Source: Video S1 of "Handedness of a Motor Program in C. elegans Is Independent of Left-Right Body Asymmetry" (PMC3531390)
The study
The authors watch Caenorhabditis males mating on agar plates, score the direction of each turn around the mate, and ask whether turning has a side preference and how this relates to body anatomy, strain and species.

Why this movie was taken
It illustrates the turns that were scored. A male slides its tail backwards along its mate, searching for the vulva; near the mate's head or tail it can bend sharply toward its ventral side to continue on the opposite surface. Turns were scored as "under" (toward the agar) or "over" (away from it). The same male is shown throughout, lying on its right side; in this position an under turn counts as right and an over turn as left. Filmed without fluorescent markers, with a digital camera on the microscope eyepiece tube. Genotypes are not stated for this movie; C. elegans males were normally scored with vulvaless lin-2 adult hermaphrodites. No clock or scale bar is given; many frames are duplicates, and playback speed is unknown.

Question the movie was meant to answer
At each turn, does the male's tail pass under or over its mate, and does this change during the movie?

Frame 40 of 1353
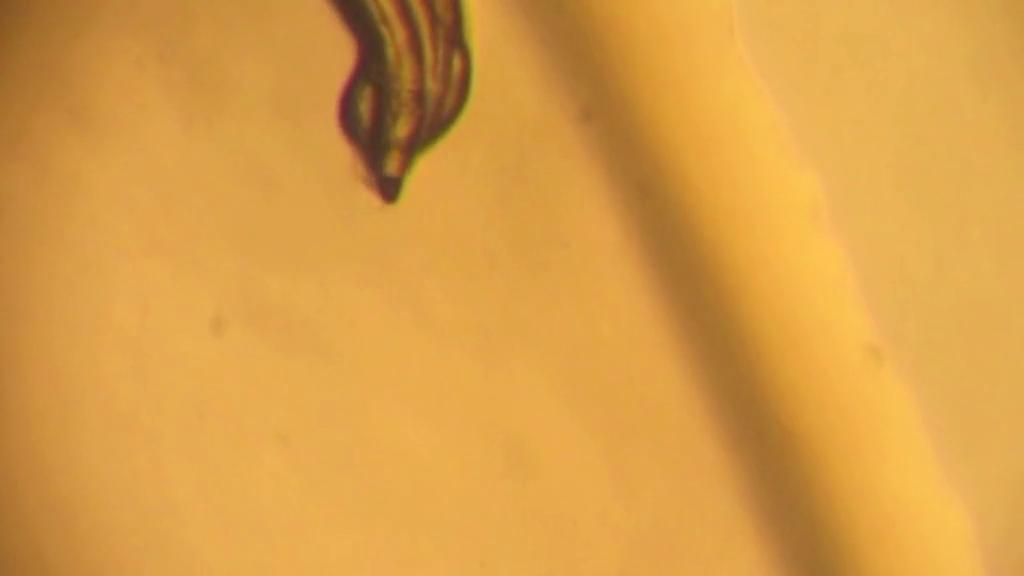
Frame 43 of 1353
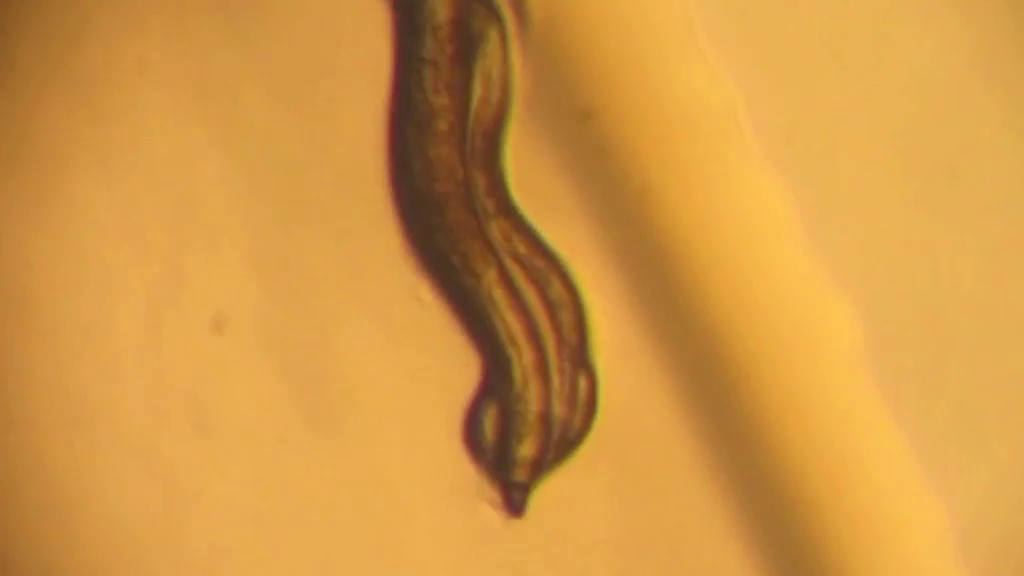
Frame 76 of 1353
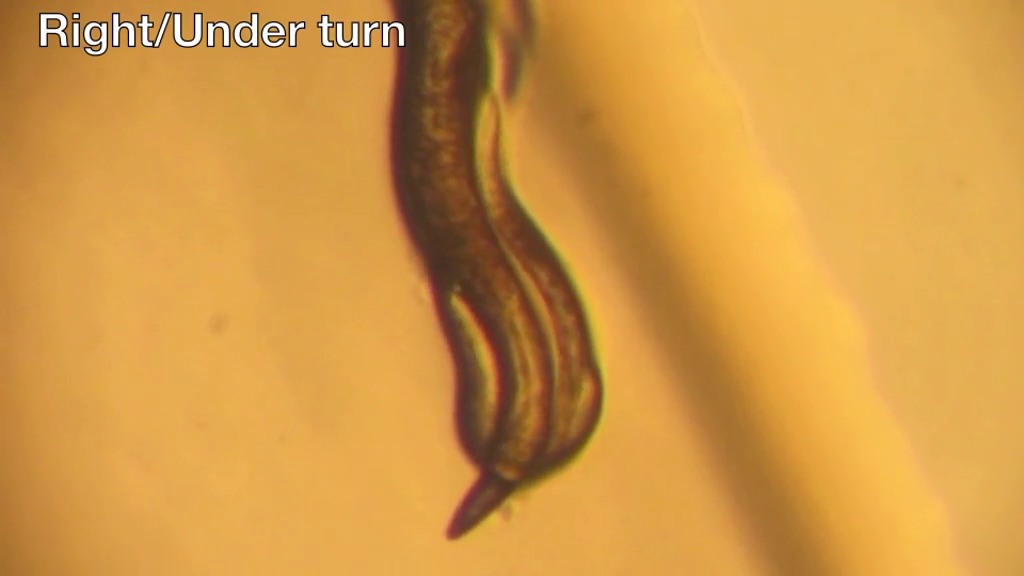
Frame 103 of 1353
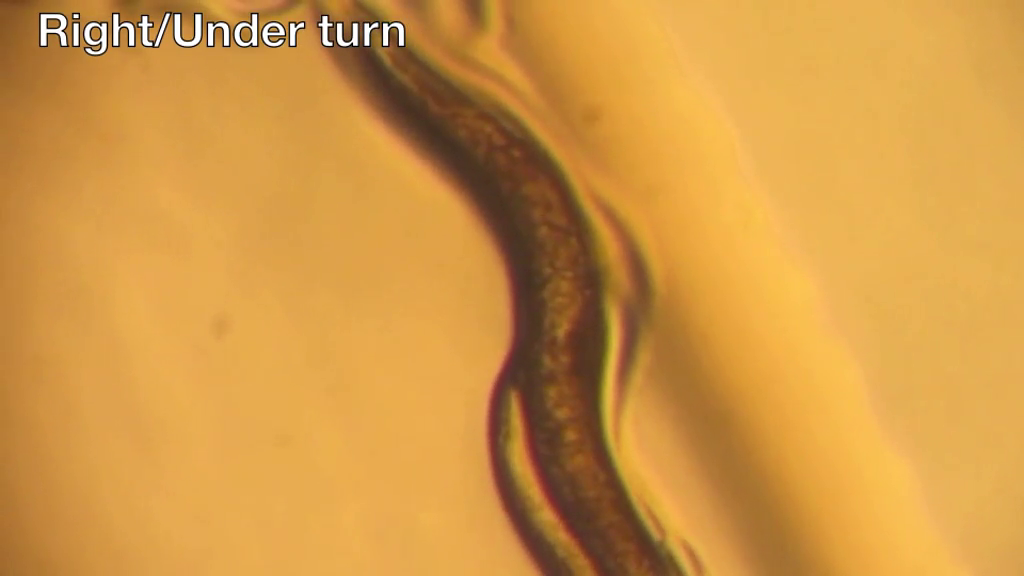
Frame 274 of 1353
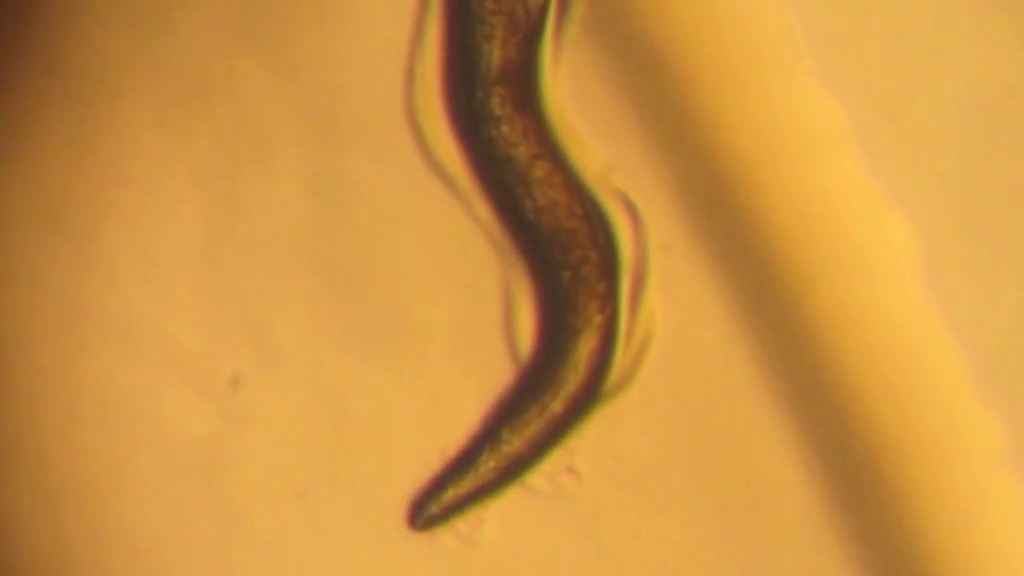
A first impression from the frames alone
Turn side comes in runs: three probable unders, then five probable overs. At the first-sequence turns (about 25-76, 205-244, 463-547) the mate's outlines run unbroken through the male's loop. At the second-sequence turns (about 694-733, 796-853, 997-1051, 1144-1168, 1306-1348) his loop is a smooth hairpin whose edges interrupt hers. Only one label per sequence anchors this. The same ventral bend can therefore go to either side, and side does not depend on which end he rounds, because both head and tail turns fall in each run. He may keep a short-term side state such as tail twist, spicule or fan posture, or residual diagonal-muscle bias. Alternatively, the way the pair sits on the agar may set the side until something resets it. Two edited excerpts chosen to show contrast could also give this pattern. The switch itself falls in the cut.

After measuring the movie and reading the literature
Worm turns repeat one side, as already reported
In this edited movie one male worm passes under his mate in all three complete turns of one excerpt and over her in all five turns of another; the source paper already says males often repeat the same side, so the movie cannot show a memory of the last turn.

What could not be tested comes first: there are no ordered, unedited turn scores, no depth imaging and no second movie. My gradient measure of depth also failed as proof: its medians for one under and one over turn are reversed, and the eight turns separate fully in only 37% of jittered paths.

A Caenorhabditis male searching for the vulva rounds each end of his mate by curling his tail ventrally, passing under or over her. By eye, 8 of 8 readable turns match their excerpt's label. In all three complete turns of the first excerpt her outlines lie in front of his folded tail. In all five of the second, his hairpin edge cuts across her body. Both ends are rounded in each block and all turns are clockwise, so neither the end nor a change in the side he lies on explains the difference here. This is one male.

The switch was not filmed: frames 670-694 dissolve between two shots. The second excerpt shows pans but no cut that I found, so its five overs are probably truly successive. Two fast jumps in the first show the same turn stage on either side, though a small trim is possible.

The source paper explains the layout. The legend says the first half shows right/under turns and the second left/over. The Results say males very often turned in the same direction in succession. Males on their right side make over turns about half the time. Repetition is therefore already reported, and the clean two-block order is most likely editorial (about 80%). Nominal odds of 0.016-0.022 do not survive that selection.

Whether males carry a short-term side state is untested. All five figures and Table S1 give per-male totals or summaries, not sequences. The nearest quantified case I opened is in zebrafish larvae, with turn chains and a two-state model. My simulations show that streaks could produce heterogeneity like that reported, but streaks alone almost never give the reported agreement between a male's two sides. So stable individual differences are needed, and streaks could only add to them. That is inference from published totals, not something the movie shows.

Verdict: observation confirmed by eye and by the authors' legend; repetition already in the paper; cause undetermined; interest low.

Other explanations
(a) Short-term turn-history state (posture, twist, neural): about 30% true of males in general, compatible with selection. For: five consecutive overs in one male; authors' remark. Against: no switch filmed; no twist or spicule difference measured; stable bias plus selection is enough.
(b) A lasting side set by how this pair sits on the agar (tilt, moisture, groove): about 25% as a contributor. For: the male's side on the agar strongly affects turn side (p=4.7e-11); tracks and mate posture differ between excerpts. Against: the male lies on the same side in both; the authors infer no strong influence of the mate's dorsoventral orientation. Local agar was not measured.
(c) Fixed individual handedness alone: about 10% for the whole pattern. It could give either run but fits both poorly (at most 0.022 before selection).
(d) Depth order misread: about 10% for several turns, somewhat more for turns 1 and 4, where my measure fails. Against: clear outline order by eye, turn 1 carries the authors' own label, and the legend describes each half as one side.
(e) Side set by which end is rounded: rejected in this movie; both ends occur in each block.

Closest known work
Nearest: PMC3531390 (source, opened): same behaviour and movie, same-side succession stated in words. Left as new: nothing in the observation; only a count of runs and a test of dependence on the previous turn, which this movie cannot supply.
PMC4841782 (passages opened): zebrafish larvae string turns into same-side chains, fitted by a two-state Markov model (about 0.85 stay in one example fish); same kind of idea with proper statistics, in a different animal and movement.
PMC5608914 (passages opened): about 10 s autocorrelation of successive turn directions in zebrafish larvae.
PMC8374539 (opened) and PMC2715377 (passages opened): ventral curling and turn quality in C. elegans males; no over-under sequences in what I read.
PMC7255866 (abstract only): males turn over or under the mate.
Searches 21-25, 31, 32, 34, 35 found no paper quantifying run structure of male turns.

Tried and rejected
Gradient-direction depth scoring: failed as proof; turn 1 and turn 4 medians are reversed and full separation occurs in only 37% of jitters. Phase correlation for hidden cuts: identifies pans, poor at frames 43 and 280 (then viewed), and missed the gradual dissolve seen by eye. Run probabilities: void under editor selection. Streaks without individual differences: match heterogeneity but fail the cross-side correlation. End-of-mate dependence: rejected. Change of the male's side on the agar: no sign. Dating the excerpts from tracks: unresolved.

